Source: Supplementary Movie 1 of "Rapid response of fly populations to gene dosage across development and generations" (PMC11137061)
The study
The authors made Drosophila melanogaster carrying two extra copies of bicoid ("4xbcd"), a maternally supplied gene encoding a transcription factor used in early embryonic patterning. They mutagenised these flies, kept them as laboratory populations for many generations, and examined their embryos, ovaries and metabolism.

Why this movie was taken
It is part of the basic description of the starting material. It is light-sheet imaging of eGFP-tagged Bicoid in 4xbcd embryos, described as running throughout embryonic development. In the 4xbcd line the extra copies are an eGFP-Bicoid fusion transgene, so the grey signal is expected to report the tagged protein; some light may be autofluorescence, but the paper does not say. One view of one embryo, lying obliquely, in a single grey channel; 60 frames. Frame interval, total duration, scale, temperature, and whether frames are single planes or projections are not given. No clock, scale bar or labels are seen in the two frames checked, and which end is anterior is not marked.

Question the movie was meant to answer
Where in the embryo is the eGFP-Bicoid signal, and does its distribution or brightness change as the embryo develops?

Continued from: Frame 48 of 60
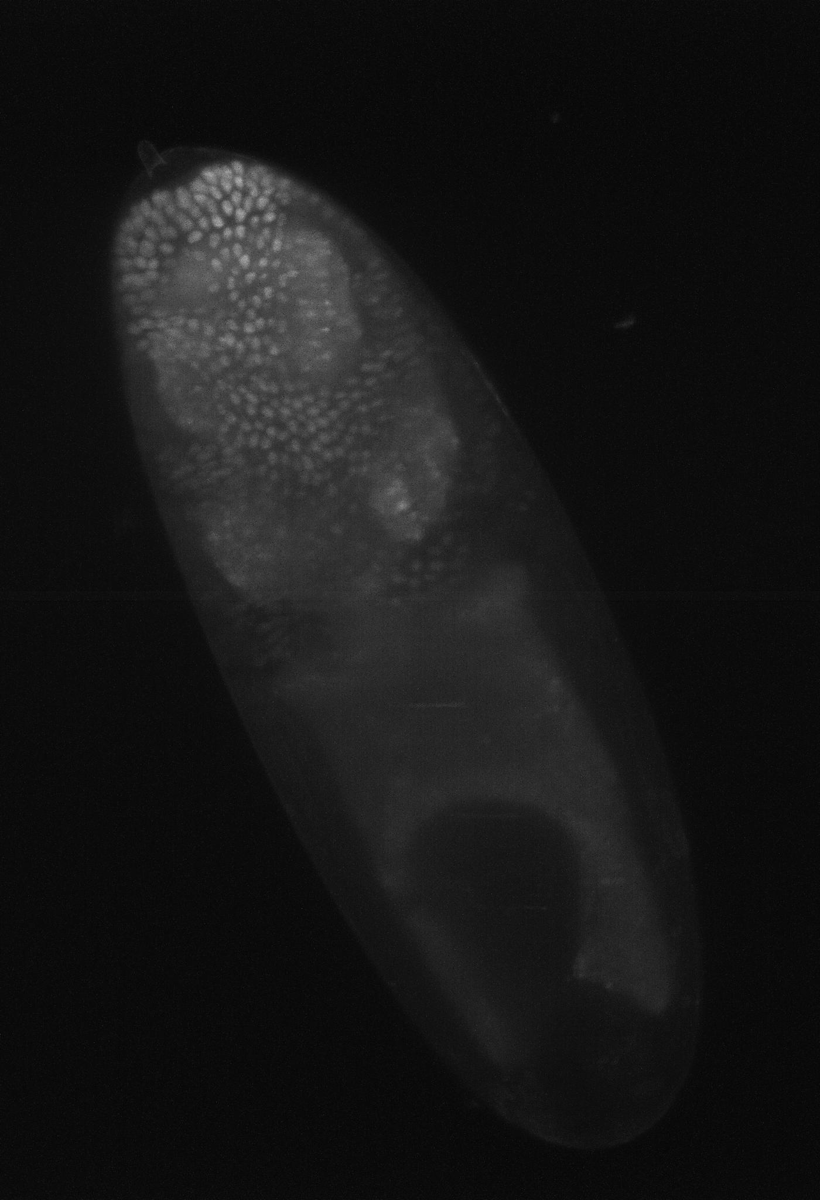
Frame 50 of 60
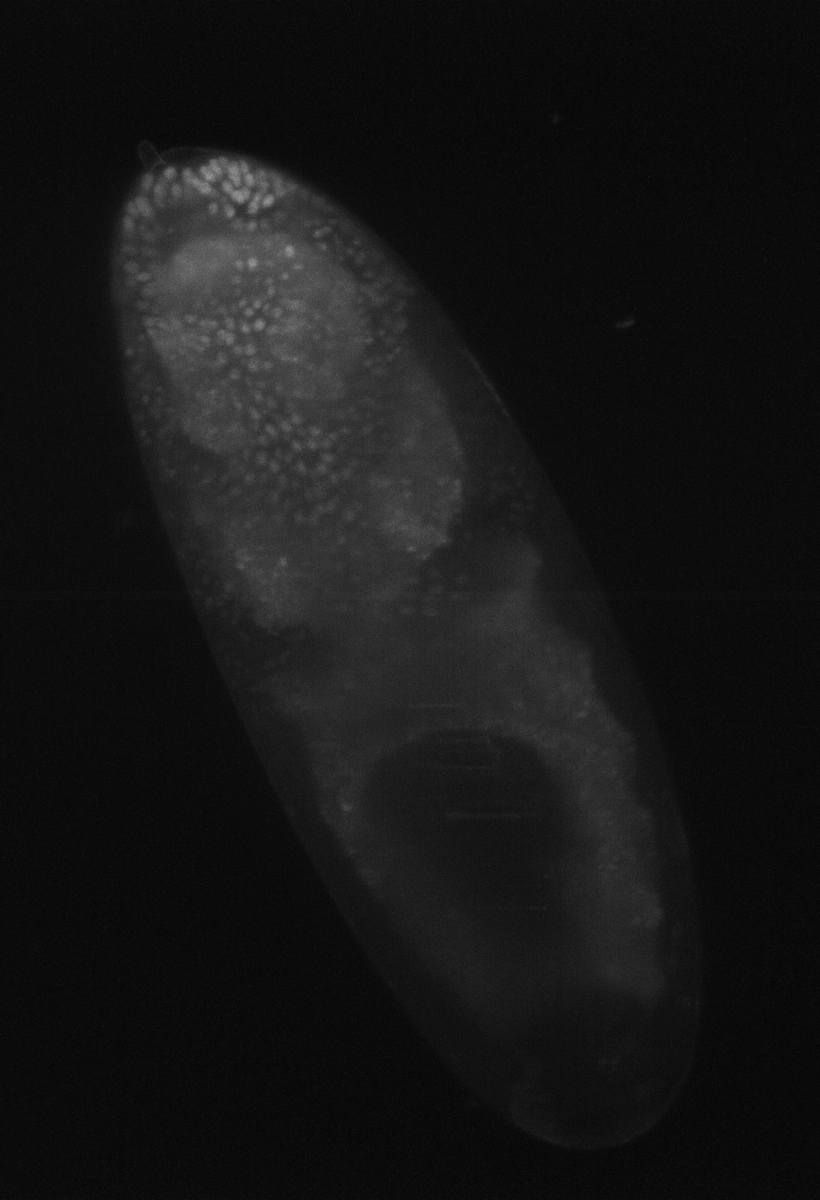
The head epithelium is almost certainly working through its cycle 14 divisions, and tagged Bicoid disperses and returns as it does. The flank zones that had just lost their nuclei fill in frames 49-50 with small, dim nuclei, the first of them in close pairs. That is what re-forming daughters would look like as they re-import what Bicoid remains. Nearer the tip, large nuclei now disappear from a band behind it. A shrinking cap at the tip keeps large, bright nuclei, so those cells have probably not divided yet. Individual cells cannot be followed, and degradation or tilting of nuclei may add to the dimming.

The two anterior diffuse patches merge into one granular dome with the nuclear strip still lying over it. This strengthens the yolk interpretation, with yolk seen through a thin cell layer.

Posteriorly, the presumed midgut pocket broadens and advances toward the head, to about 60% of embryo length from the anterior end. The yolk's flank border turns scalloped, probably where it meets rearranging germband cells.

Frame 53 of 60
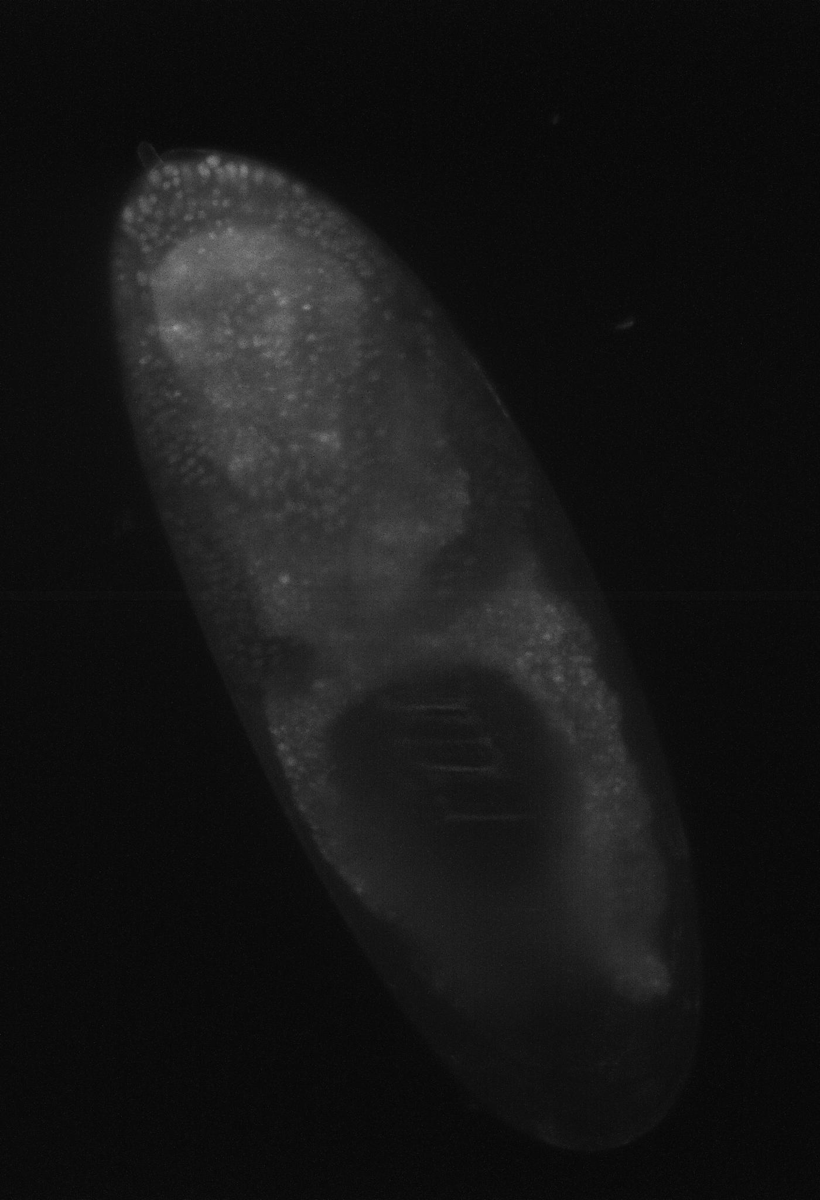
Division has now swept forward almost to the head tip, so tagged Bicoid is shared among smaller nuclei. The bright cap of large nuclei shrinks step by step. Just behind it, a band of cells loses its nuclei and is evenly hazy around frames 51-52, then small, round, dimmer nuclei fill it by frame 53. This release and return is what a local cycle 14 mitosis predicts. Only a thin row of large, brighter nuclei remains at the rim, probably still undivided. Behind the tip, labelled nuclei over the yolk dome also fade and fine, weak ones persist along the flank. Dilution among daughters, degradation without new synthesis and loss of focus could all contribute.

The posterior pocket widens but its headward advance slows, from 3-4% of embryo length per frame before to about 1% or less by frame 53. In other embryos germband extension also has a fast phase, of about 30 min, followed by a slow one (PMC13060839). The yolk squeezed against its flanks becomes conspicuously granular, with rounded, similar-sized spots. Because this region lacked nuclear Bicoid, autofluorescent yolk granules are likelier than renewed Bicoid uptake; packing or focus could explain the brightening. The fixed parallel streaks across the pocket are probably optical, not tissue.

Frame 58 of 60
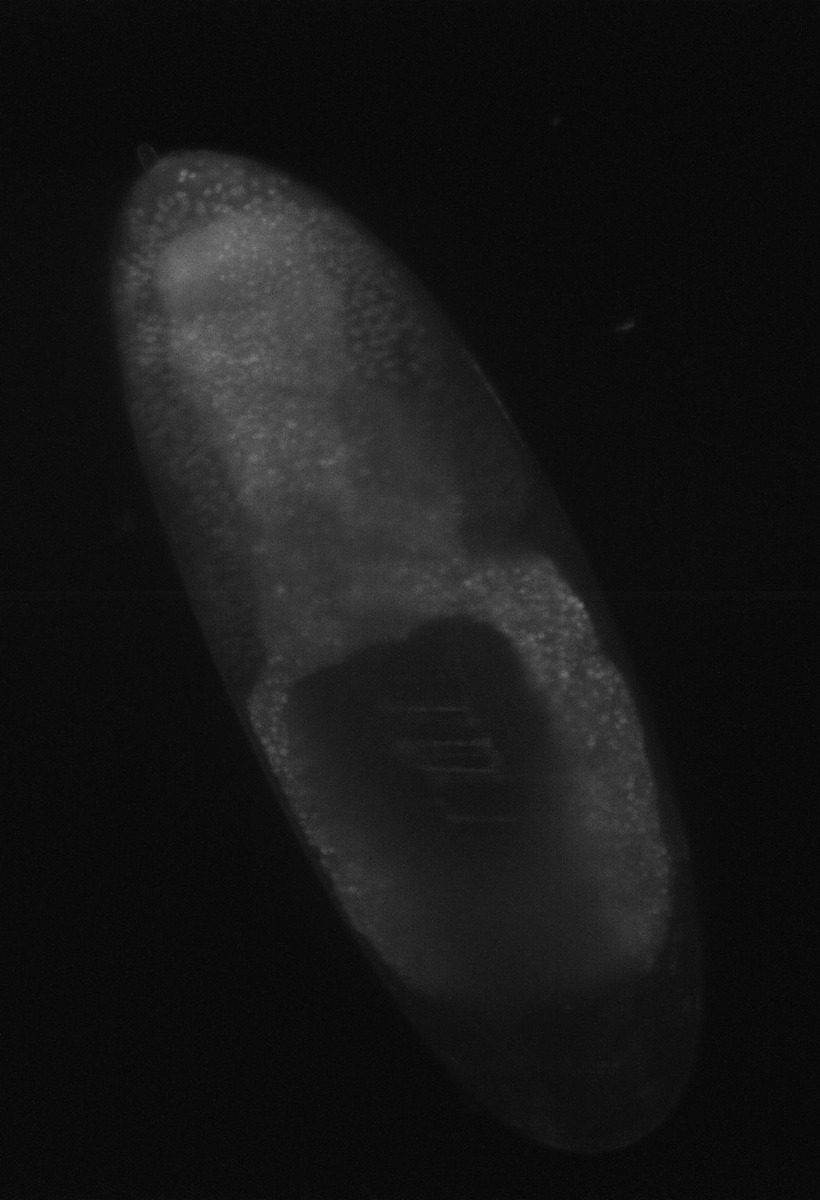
The last large nuclei at the head tip are now almost certainly dividing, while the germband extends more slowly. The row of bright rim nuclei persists to about frame 55, thins at 56, and by 57 the tip is almost empty of nuclei and evenly hazy, as when mitosis releases Bicoid into the cytoplasm. At frame 58 the first small, bright, paired spots appear there, probably daughters beginning to re-import it. The tip goes last, after the cells behind it. Elsewhere in the head, tagged Bicoid is faint in small nuclei, probably through dilution and degradation.

Dense, dim nuclei become more visible along the head's flanks beside the yolk dome. They are small, like the daughters seen there earlier, and have probably packed together or moved into focus, so they are not evidence of new Bicoid synthesis.

The posterior invagination creeps headward by about 1% of embryo length per frame, and its smooth front becomes angular, then lobed from frame 57, perhaps as the midgut primordium and adjacent germband fold against the yolk. The dark clefts on both flanks at mid-embryo become shallower, leaving steps in the yolk's outline; the furrow may be unfolding or leaving the focal plane. Yolk granules now press close beneath the surface beside the pocket, perhaps under a thinning amnioserosa, which is unlabelled.

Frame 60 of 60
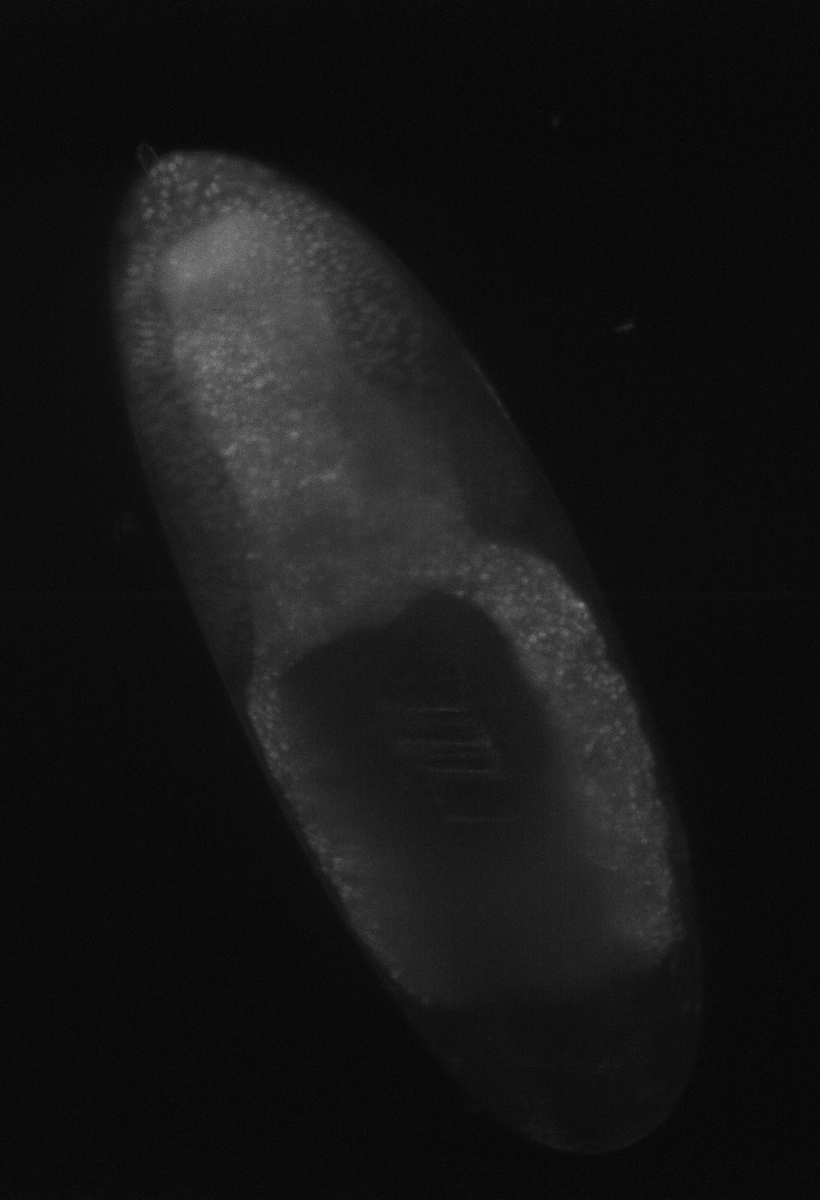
The cells at the anterior tip have re-formed nuclei and are taking tagged Bicoid back up, while the germband probably still extends slowly as the movie ends. Where the tip was hazy and almost without nuclei, small, separate, fairly bright nuclei, several in pairs or close groups, multiply through frames 59 and 60. They are smaller than the ones that vanished, so this fits daughters reloading after mitosis rather than nuclei drifting back into focus. It also shows that some tagged Bicoid survives to be imported.

The presumed midgut pocket edges headward to about 47% of embryo length, its front keeping one blunt peak with a lower shoulder beside it. The yolk's step at mid-embryo smooths further. Nuclei on one head flank blur, while the granular strip behind the dome narrows and coarsens. Its irregular spots now resemble flank yolk, so its brightening is not good evidence of Bicoid.

Overall, eGFP-Bicoid built an anterior gradient, cycled through nuclei with each division, persisted into gastrulation, then became weaker and patchy as head cells divided. Degradation and dilution are likely but cannot be separated here. Despite the movie's description, the recording appears to stop well before embryogenesis ends.

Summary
Maternal bicoid mRNA at the anterior pole is normally translated after egg activation, and the protein spreads, decays and enters nuclei, where its concentration sets target gene boundaries. In this embryo, eGFP-Bicoid already capped one pole at frame 1 and filled the anterior cytoplasm by frame 9, when nuclei appeared along the anterior cortex. They were brightest at the pole and undetectable by about mid-embryo. Nuclei lost Bicoid together and regained it three times (empty at frames 11, 14-15 and 20-21), as expected when mitosis opens nuclear envelopes. No such division followed through frames 22-41 and nuclei lengthened, so this was probably cycle 14 with unseen cellularization, and the three mitoses probably those ending cycles 11-13. Clefts, almost certainly the cephalic furrow, opened in frames 42-43. Unlabelled posterior tissue then pushed headward through the yolk, fast to about frame 52 and slowly to frame 60, probably midgut invagination with germband extension. From frame 47, head regions in turn lost nuclear Bicoid and regained it in smaller, dimmer nuclei, almost certainly through cycle 14 divisions.

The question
The movie answers this partly. Location is clear: the signal is concentrated anteriorly, first as a cytoplasmic haze (frames 1-9), then as a nuclear gradient fading toward mid-embryo (17-45). It changes clearly too: it builds up, disperses and returns with divisions (9-25), brightens in anterior nuclei to about frame 38, dims modestly by 45, and is patchy and weaker by 50-60. The later decline is less certain, because tissue moves through focus and cells divide. Granular posterior signal, and much of the head's, is probably autofluorescent yolk; no untagged control is shown. The recording appears to stop during germband extension, so later embryogenesis is not addressed.

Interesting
First, the presumed cephalic furrow lies about 38-41% from the anterior end (frames 43-45), against about 34% in wild type (PMC7332292). Extra Bicoid could have shifted it. Confidence is moderate: the view is oblique and there is one embryo. Compare furrow position and Even-skipped stripe 1 in 2xbcd and 4xbcd siblings.

Second, nuclei keep much tagged Bicoid into gastrulation (frames 43-50): front nuclei dim by only about a tenth to a quarter between frames 38 and 45. Other work reports sharply reduced synthesis in cycle 14, partly reduced degradation, and a half-life of about 17-37 min early in that cycle (PMC6121778). Dose, slow turnover or a stable eGFP tag could explain the persistence. Persistence is fairly certain, its cause unknown. Measure decay by photoconverting tagged Bicoid, and stain untagged embryos for Bicoid.

Third, head regions empty and then refill with small, often paired nuclei in sequence: flanks (47-50), the band behind the tip (51-53), the tip last (56-60). Mitotic domains probably pattern when nuclei lose Bicoid and how it is diluted. Confidence is fairly high for division, low for any effect on total Bicoid. Image with a histone marker, and block these divisions in string mutants to see whether Bicoid still falls.

